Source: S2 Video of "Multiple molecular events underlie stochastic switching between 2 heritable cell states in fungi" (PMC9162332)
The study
C. albicans has two heritable cell types, white and opaque, and changes between them are rare and unpredictable. The authors grow cells in microfluidic traps, follow single cells and their family trees by time-lapse microscopy, and measure Wor1, a master regulator and marker of the opaque state.

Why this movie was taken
It is one of the recordings used to trace Wor1 through a family of related cells. Switching-competent a/Δ diploid cells, taken from white colonies, enter one barrier trap from the right and divide there in flowing medium at 25°C. Both copies of Wor1 are fused to mGFP, a GFP carrying the A206K mutation that prevents dimerisation. Grey is DIC; green is Wor1-mGFP, a nuclear protein. Images were taken every 12 min with a 100× objective; the printed clock runs from 6.0 to 23.8 h. The movie is shown twice, with tracked cells labelled the second time. No scale bar is given.

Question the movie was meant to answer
Does Wor1 signal appear in any cells, when, and how are cells with and without it related by descent?

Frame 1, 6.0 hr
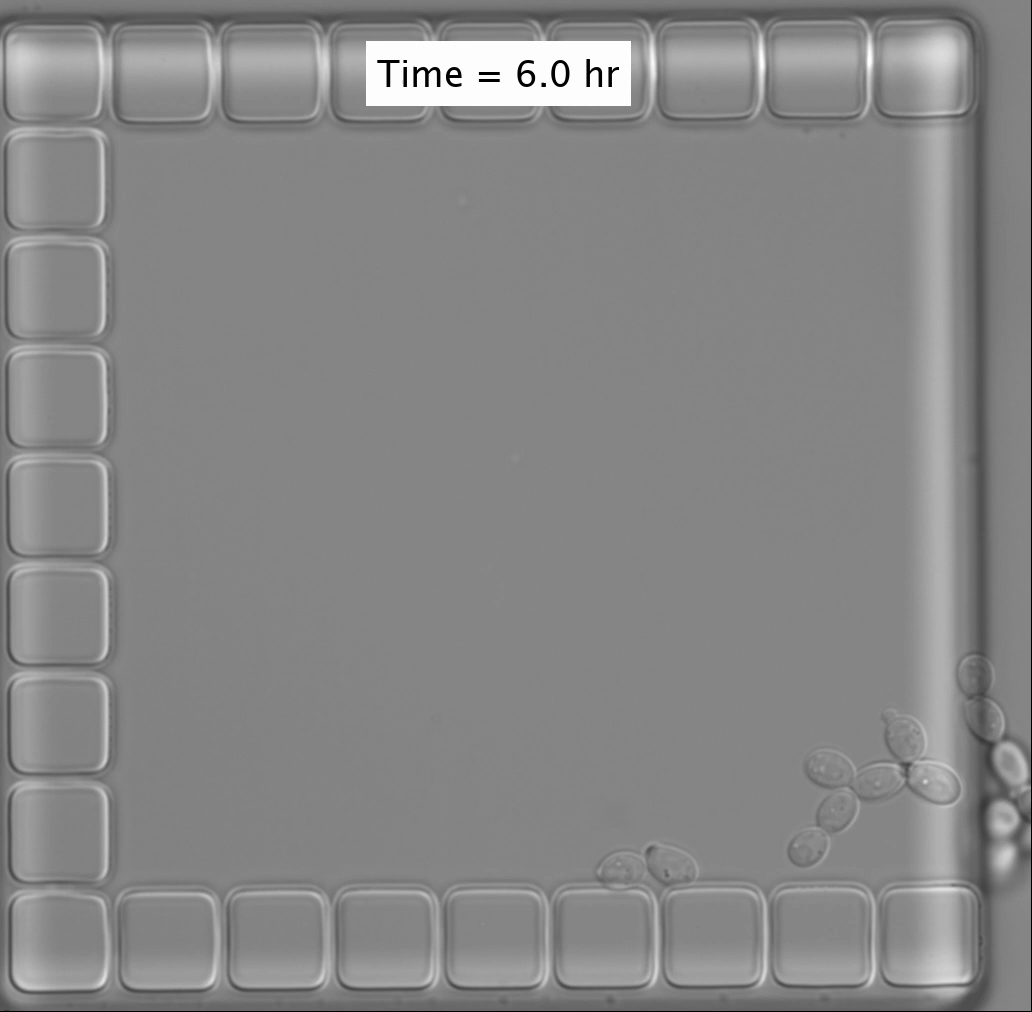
These are *Candida albicans* yeast cells that multiply by budding, so mothers and daughters stay close together and a family tree can be read from successive buds. In most diploid cells the a1-α2 repressor holds WOR1 off. An a/Δ cell cannot make that repressor, so it can switch. Other work shows that Wor1 binds its own promoter and activates it, alongside other regulators. White cells sit at very low Wor1, while opaque cells hold themselves at high Wor1 and pass that state on through division. A rare rise in Wor1 that engages this feedback could therefore flip a cell and its descendants. Here every WOR1 copy carries mGFP, so nuclear signal reports the regulator itself, and the trap retains relatives while fresh medium flows past.

At 6.0 h the founders are few and look white: oval cells, with no Wor1-mGFP detectable in any of them, although levels below detection cannot be excluded. A pair rests against the barrier and a branched group of six lies near the open side, with more cells just outside. The group's joined, end-to-end arrangement suggests recent budding. One member of each group is just starting a bud, so both families are growing and cycling. Descent within each group, and between groups, cannot be read from this single frame.

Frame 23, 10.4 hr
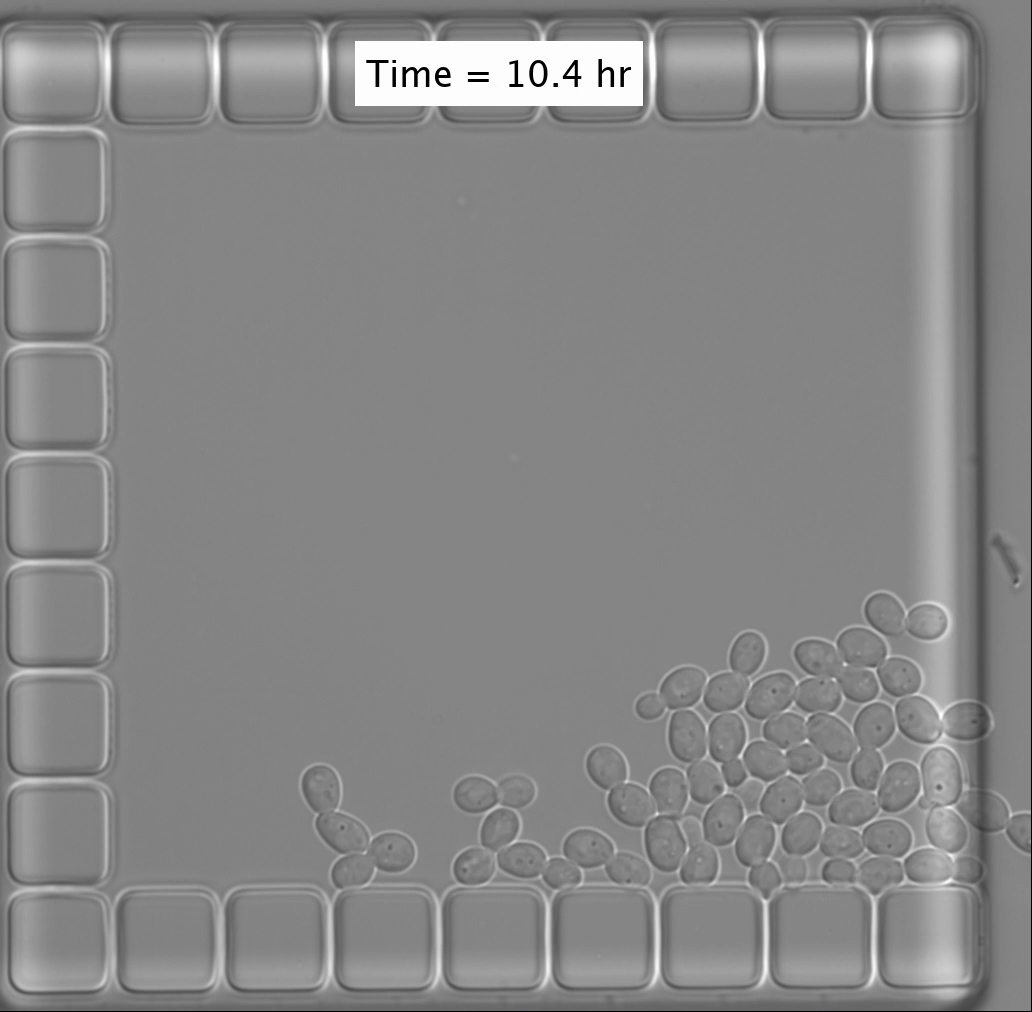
The founders' families are multiplying quickly and remain outwardly white. The cells outside the trap are gone by 7.0 h, probably washed off by the flow, so the residents very likely descend from the eight founders inside. Those eight had become 16 by about 7.2 h and are now roughly 60, nearly three doublings at about 1.4 to 1.5 h each.

Budding runs in loose waves: many small buds appear together near 6.4, 7.9 and 9.5 h, then fill out to near mother size. Close relatives started at similar cycle stages, and daughters rebud almost as soon as their mothers, keeping the family partly in step. The tracked repeat of the movie follows one branch. The bud that emerged on the pair at the start becomes cell 0, which buds off cell 1 at 7.6 h and cell 2 at about 9.3 h, so it makes its first bud about 1.5 h after it emerged. Cells 0 and 1 come loose from the pair at 8.2 to 8.4 h and slide along the barrier toward the closed side, so one branch of the founder pair becomes a separate cluster there.

No cell shows Wor1-mGFP. Any rise in Wor1 so far has stayed below detection, consistent with the feedback loop remaining unengaged through about three generations. Division dilutes existing protein, so a switch would need synthesis to outpace this growth.

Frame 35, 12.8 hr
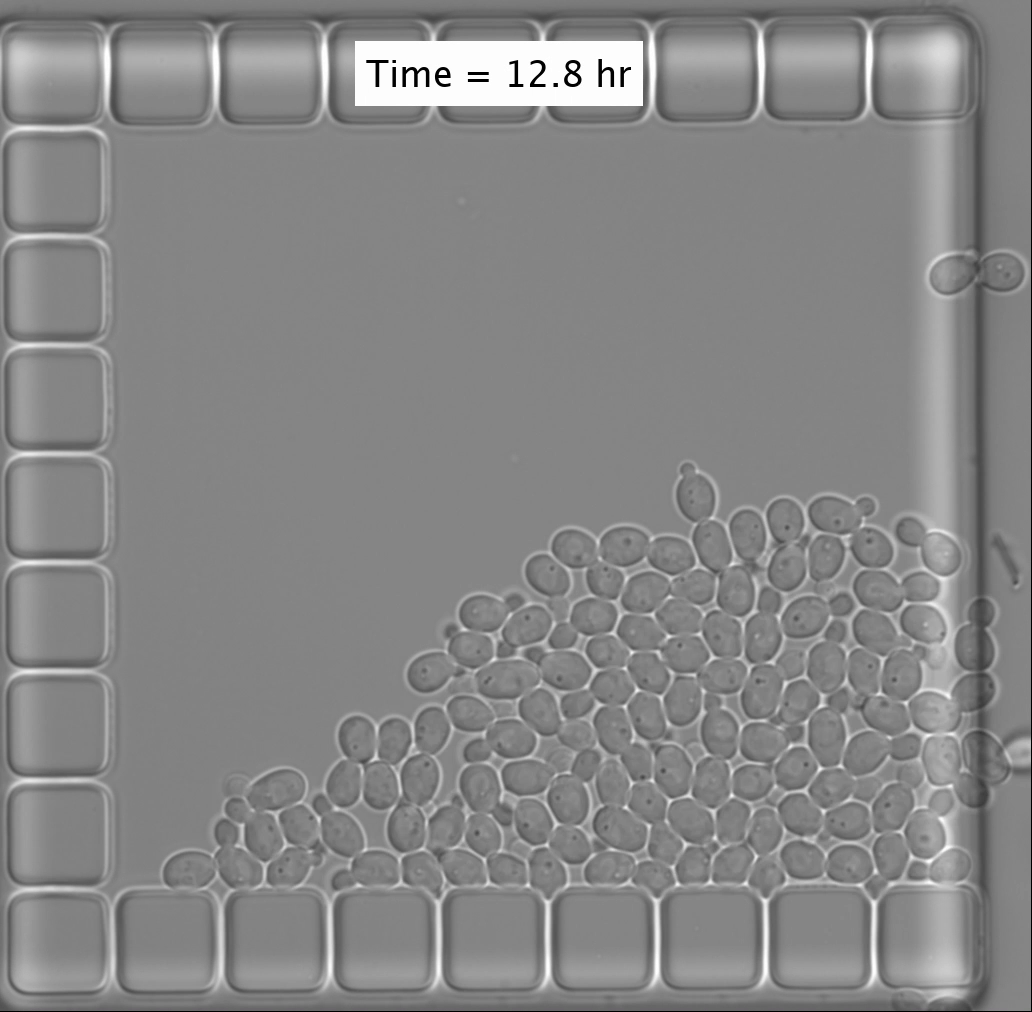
The white-looking family keeps growing exponentially, and no nucleus shows detectable Wor1-mGFP. About 60 cells have become roughly 140, not counting the smallest buds, and some are spilling out through the open side, so the retained count understates division. Small buds are common near 11.2 h and again at 12.8 h, with most filled out between, so the loose budding waves persist about 1.6 h apart. Steady flow and this pace argue against nutrient limitation.

Expansion now mixes lineages. A loose pair is sitting in open space by 10.6 h, just as a pair disappears from the colony's upper edge, and it buds into a small cluster that the advancing colony absorbs around 12.0 h. It is probably that edge pair, though arrival from outside is possible, and another budded pair appears at the opening by 12.6 h. The earlier inference that all residents descend from eight founders is therefore less secure, and neighbours need not be close kin: descent must be followed bud by bud.

That can be done for the small cluster leading along the barrier. Cell 2 has made two buds of its own, cell 2.1 at 11.0 h and cell 2.2 at about 12.4 h. Cells 2 and 2.1 come away from cell 0 at about 11.8 h and now lead the advance toward the closed corner.

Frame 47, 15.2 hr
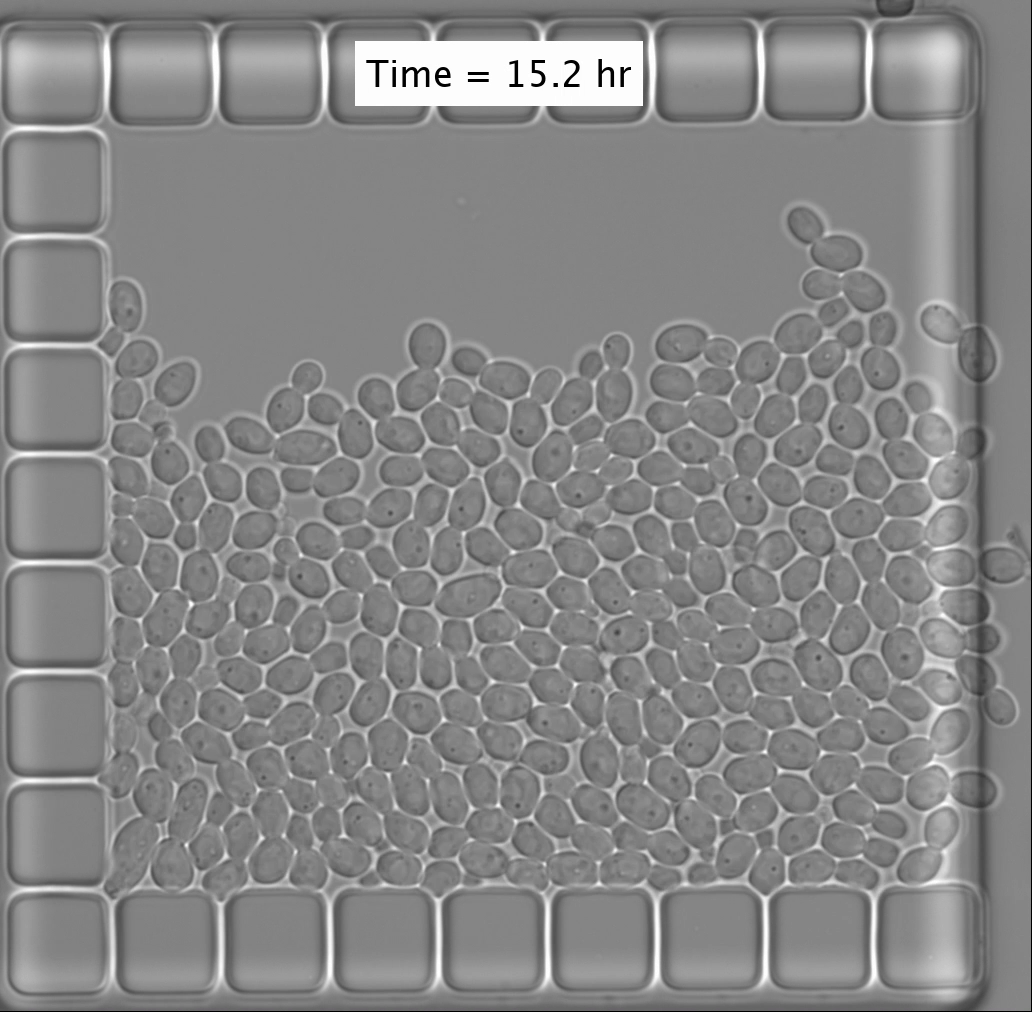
The white-looking population keeps budding and has grown into a packed sheet, still with no detectable Wor1-mGFP in any nucleus. Retained cells roughly double, from about 140 to nearly 300. That is fewer than unchanged doubling predicts, probably because growth pushes cells out through the open side, though some slowing under crowding cannot be excluded. Small buds are again common near 14.4 h and are filling out by 15.2 h, so the roughly 1.6 h budding wave persists in most of the sheet. The colony reaches the far barrier by about 14.4 h.

One branch in the closed corner leaves that rhythm. Cell 2.1, born at 11.0 h, makes its first bud (2.1.1) only at about 14.0 h, about 3 h later where cell 2 took about 1.7 h. Cell 2 has not budded since 12.4 h. Its daughter 2.2 is still unbudded nearly 3 h after it emerged and is growing longer and larger instead. Division has slowed here while growth continues; confinement or an internal change could each cause that.

A pair appears on the far barrier at 14.0 h and four cells lie there 0.4 h later, too fast for division, so more must have drifted across. More loose cells appear nearby at 14.4 to 14.6 h, and the colony then merges with these groups, which strengthens the doubt about a closed founder family.

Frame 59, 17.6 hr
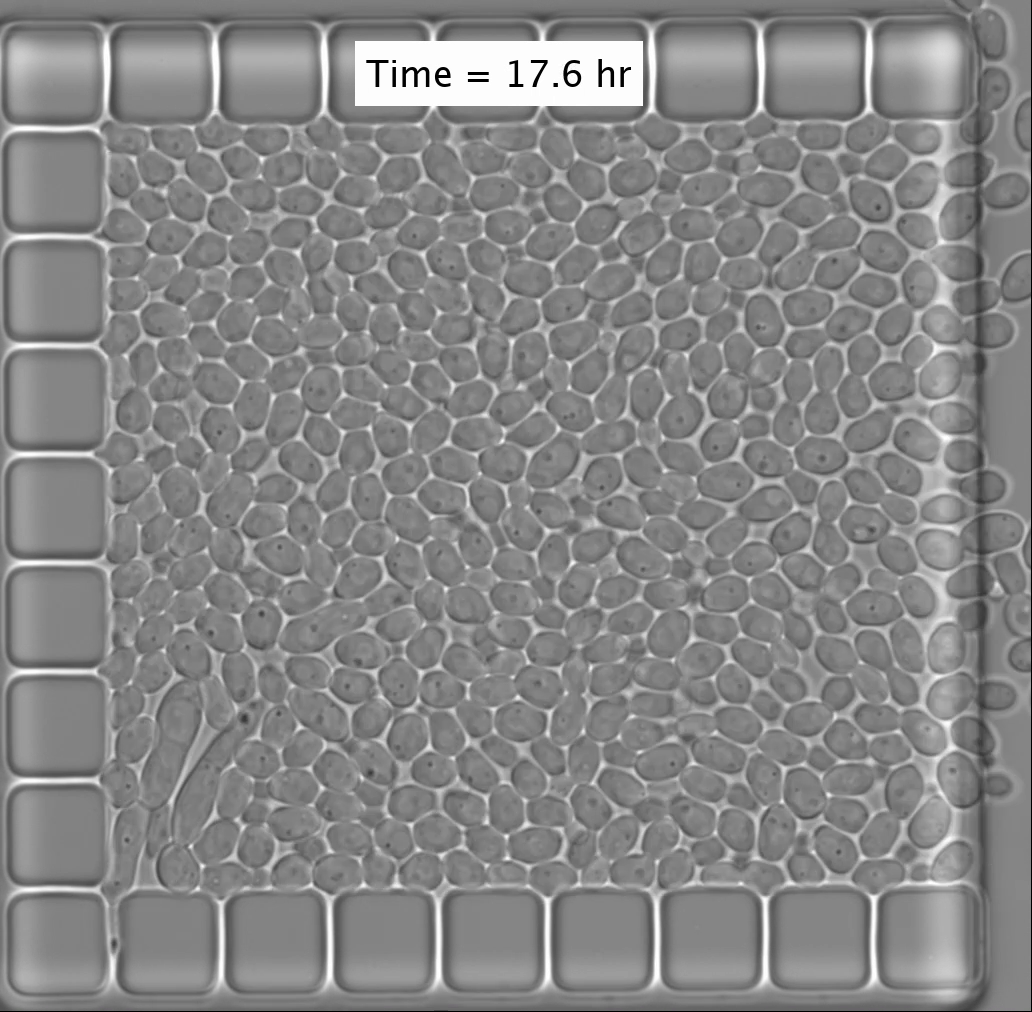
The population reaches confluence, and from here the trap is refilled by division and emptied through its open side. The white-looking sheet closes the last gap by about 16.8 h, and cells then crowd over the opening. Roughly 300 retained cells have become over 400, far below the near-tripling that unchanged division would give. Most of the shortfall is probably export, though pressure may also slow growth. Branches of the family are therefore being lost, and those deepest inside should be kept longest.

The slowed branch in the closed corner now grows abnormally long. Cell 2.2 buds for the first time at about 16.6 h, some 4 h after it emerged, and has reached about three normal cell lengths. It then resumes budding: cell 2.2.1 fills out below it and a second bud shows by 17.6 h. Its niece 2.1.1, the curved cell beside it, has gone about 3.6 h without a visible bud and tapers to a narrow tip. Their older relative, cell 2, makes its third bud (2.3) only at about 16.6 h, 4 h after its second. Growth thus continues without timely division in several close relatives, and because growth goes mainly to length, the cells look filamentous. Opaque cells are elongated too, but no nucleus here shows Wor1-mGFP. Confinement, a cell-cycle delay or filamentous growth could explain the shape, so it is not evidence of switching.

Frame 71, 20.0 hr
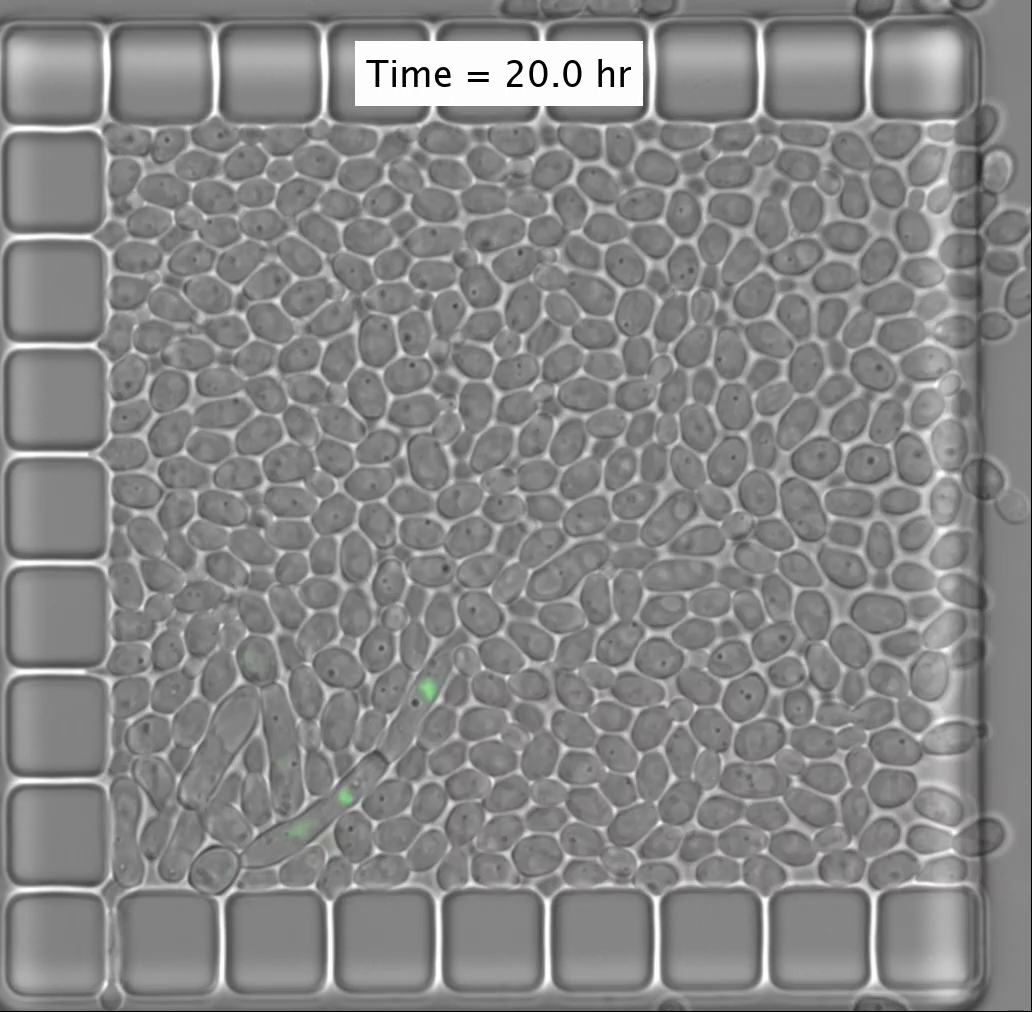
Wor1 has now risen to detectable levels in one branch of the closed corner, first in the curved, tapered cell (2.1.1) and the long bud extending from its tip. Two faint spots are present in the cell from about 18.0 h, one mid-cell and one near the tip, so it probably already holds two nuclei. At 18.8 h both dim and the tip signal is drawn out along the cell. By 19.2 h three spots stand apart, two in the older cell and one in its outgrowth (2.1.1.1), so the dimming was most likely a nuclear division and not a loss of Wor1. The signal then more than doubles by 20.0 h despite growth. Accumulation therefore outpaces dilution, consistent with WOR1 feedback engaging, though a heritable opaque state is not yet shown.

Two more cells turn faintly positive, an elongated one (2.3) from about 18.8 h and the rounder one it grew from (2) by about 19.8 h. They are close kin: cell 2 is the mother of 2.3 and the grandmother of 2.1.1. The granddaughter and daughter light up before the mother, 2 to 4 h after they emerged as buds, so visible Wor1 was not simply handed down. Cell 2.1, which links cell 2 to 2.1.1, stays dark and has not budded since 14 h, and the long waisted sister 2.2 stays dark while budding fast, so elongation and close kinship alone do not predict Wor1. In 2.1.1, elongation preceded detection; undetected Wor1, delayed mGFP maturation or a separate growth response could explain that order.

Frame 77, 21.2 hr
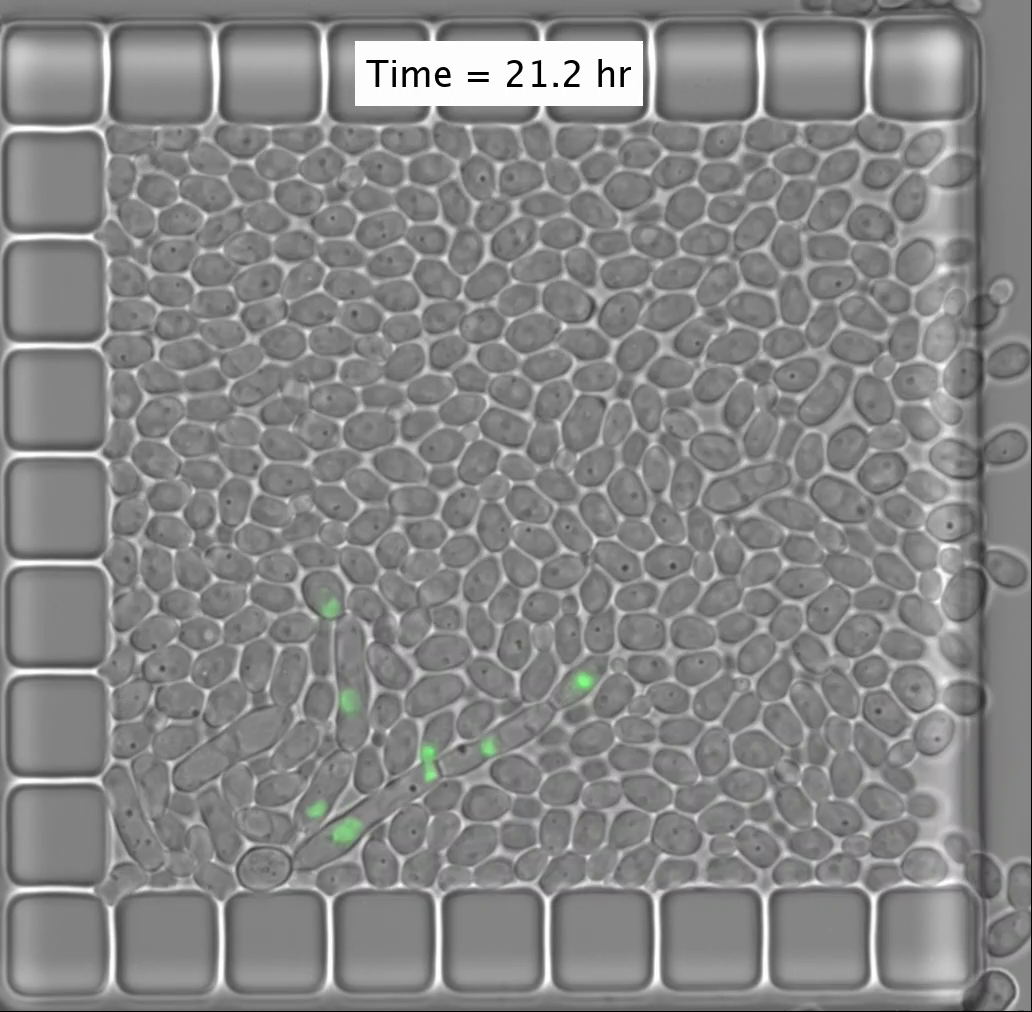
Wor1 is accumulating in three related cells and passing on through nuclear division. In the outgrowth, the single spot stretches at 20.4 h and becomes two by 20.6 h, one moving toward the tip into a new distal bud. The elongated cell 2.3 does the same: its dim nucleus stretches at 20.4 h, and by 20.6 h a second faint spot lies in its new bud (2.3.1), which sits beside the older cell's base and is clear by 21.2 h. That bud therefore most likely received its Wor1 from its mother and is not a fresh activation. This behaviour strengthens the identification of the spots as nuclei, and signal in both products shows protein inheritance, but not yet a stable opaque state.

In the older cell the distal nucleus slips back toward the basal one at 20.8 h, then by 21.0 h lies two-lobed at the neck of a new lateral bud (2.1.1.2), so it is highly mobile. The rounder cell 2 and its daughter 2.3 brighten steadily. Fresh activation is thus confined to cell 2, its daughter 2.3 and its granddaughter 2.1.1, within about two hours. A shared ancestor primed below detection could explain this, but cell 2's other two daughters, the dark cell 2.1 at the older cell's base and the dark waisted cell 2.2 with its buds, show that descent from cell 2 is not sufficient. Local conditions shared with dark neighbours are not sufficient either. The rounder cell shows that detectable Wor1 does not require marked elongation.

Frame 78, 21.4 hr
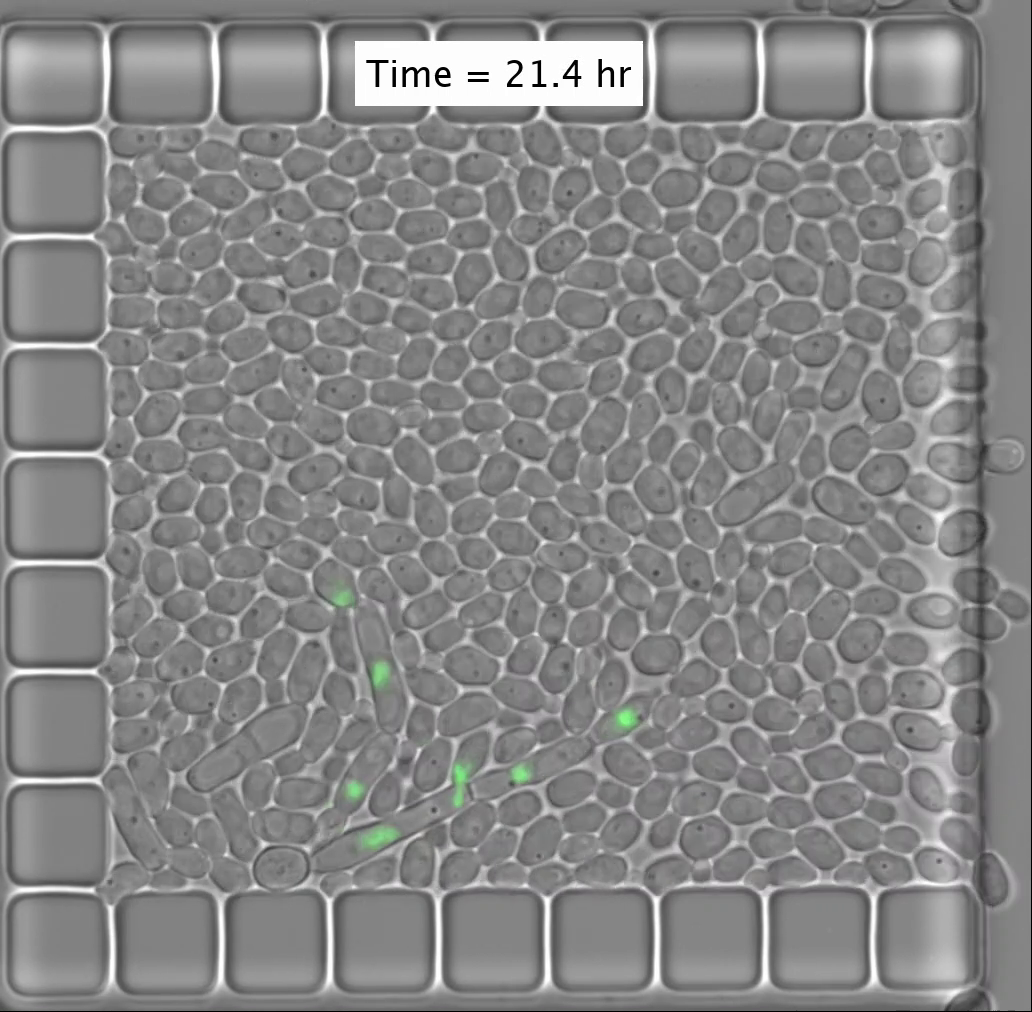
The older positive cell still has its distal nucleus in the neck of the lateral bud, and Wor1 is being carried across with it. The signal, two-lobed since 21.0 h, is now drawn out between a slender part in the mother and a broader part in the bud. A nucleus stretched through a neck could be dividing, as in closed mitosis, or squeezing through whole. Two separate masses have not formed, and the signal keeps rising without a split, so this frame cannot decide between them. In *C. albicans* hyphae, nuclei are strongly mobile and are often delayed as they pass the septin ring (PMC4767323). The same cell's basal nucleus has become longer and uneven, possibly an early division, though movement or a shape change could look similar.

No further cell has become detectably positive. The other Wor1 nuclei persist, with the cell beside the older cell's base (2.3.1) showing a more compact spot. It lies end to end with the elongated and rounder positive cells because the three are successive generations: the rounder cell 2 budded off 2.3, which budded off 2.3.1. Growth is shifting the positive cells toward the open side, while the waisted sister 2.2, carried along too, remains dark.

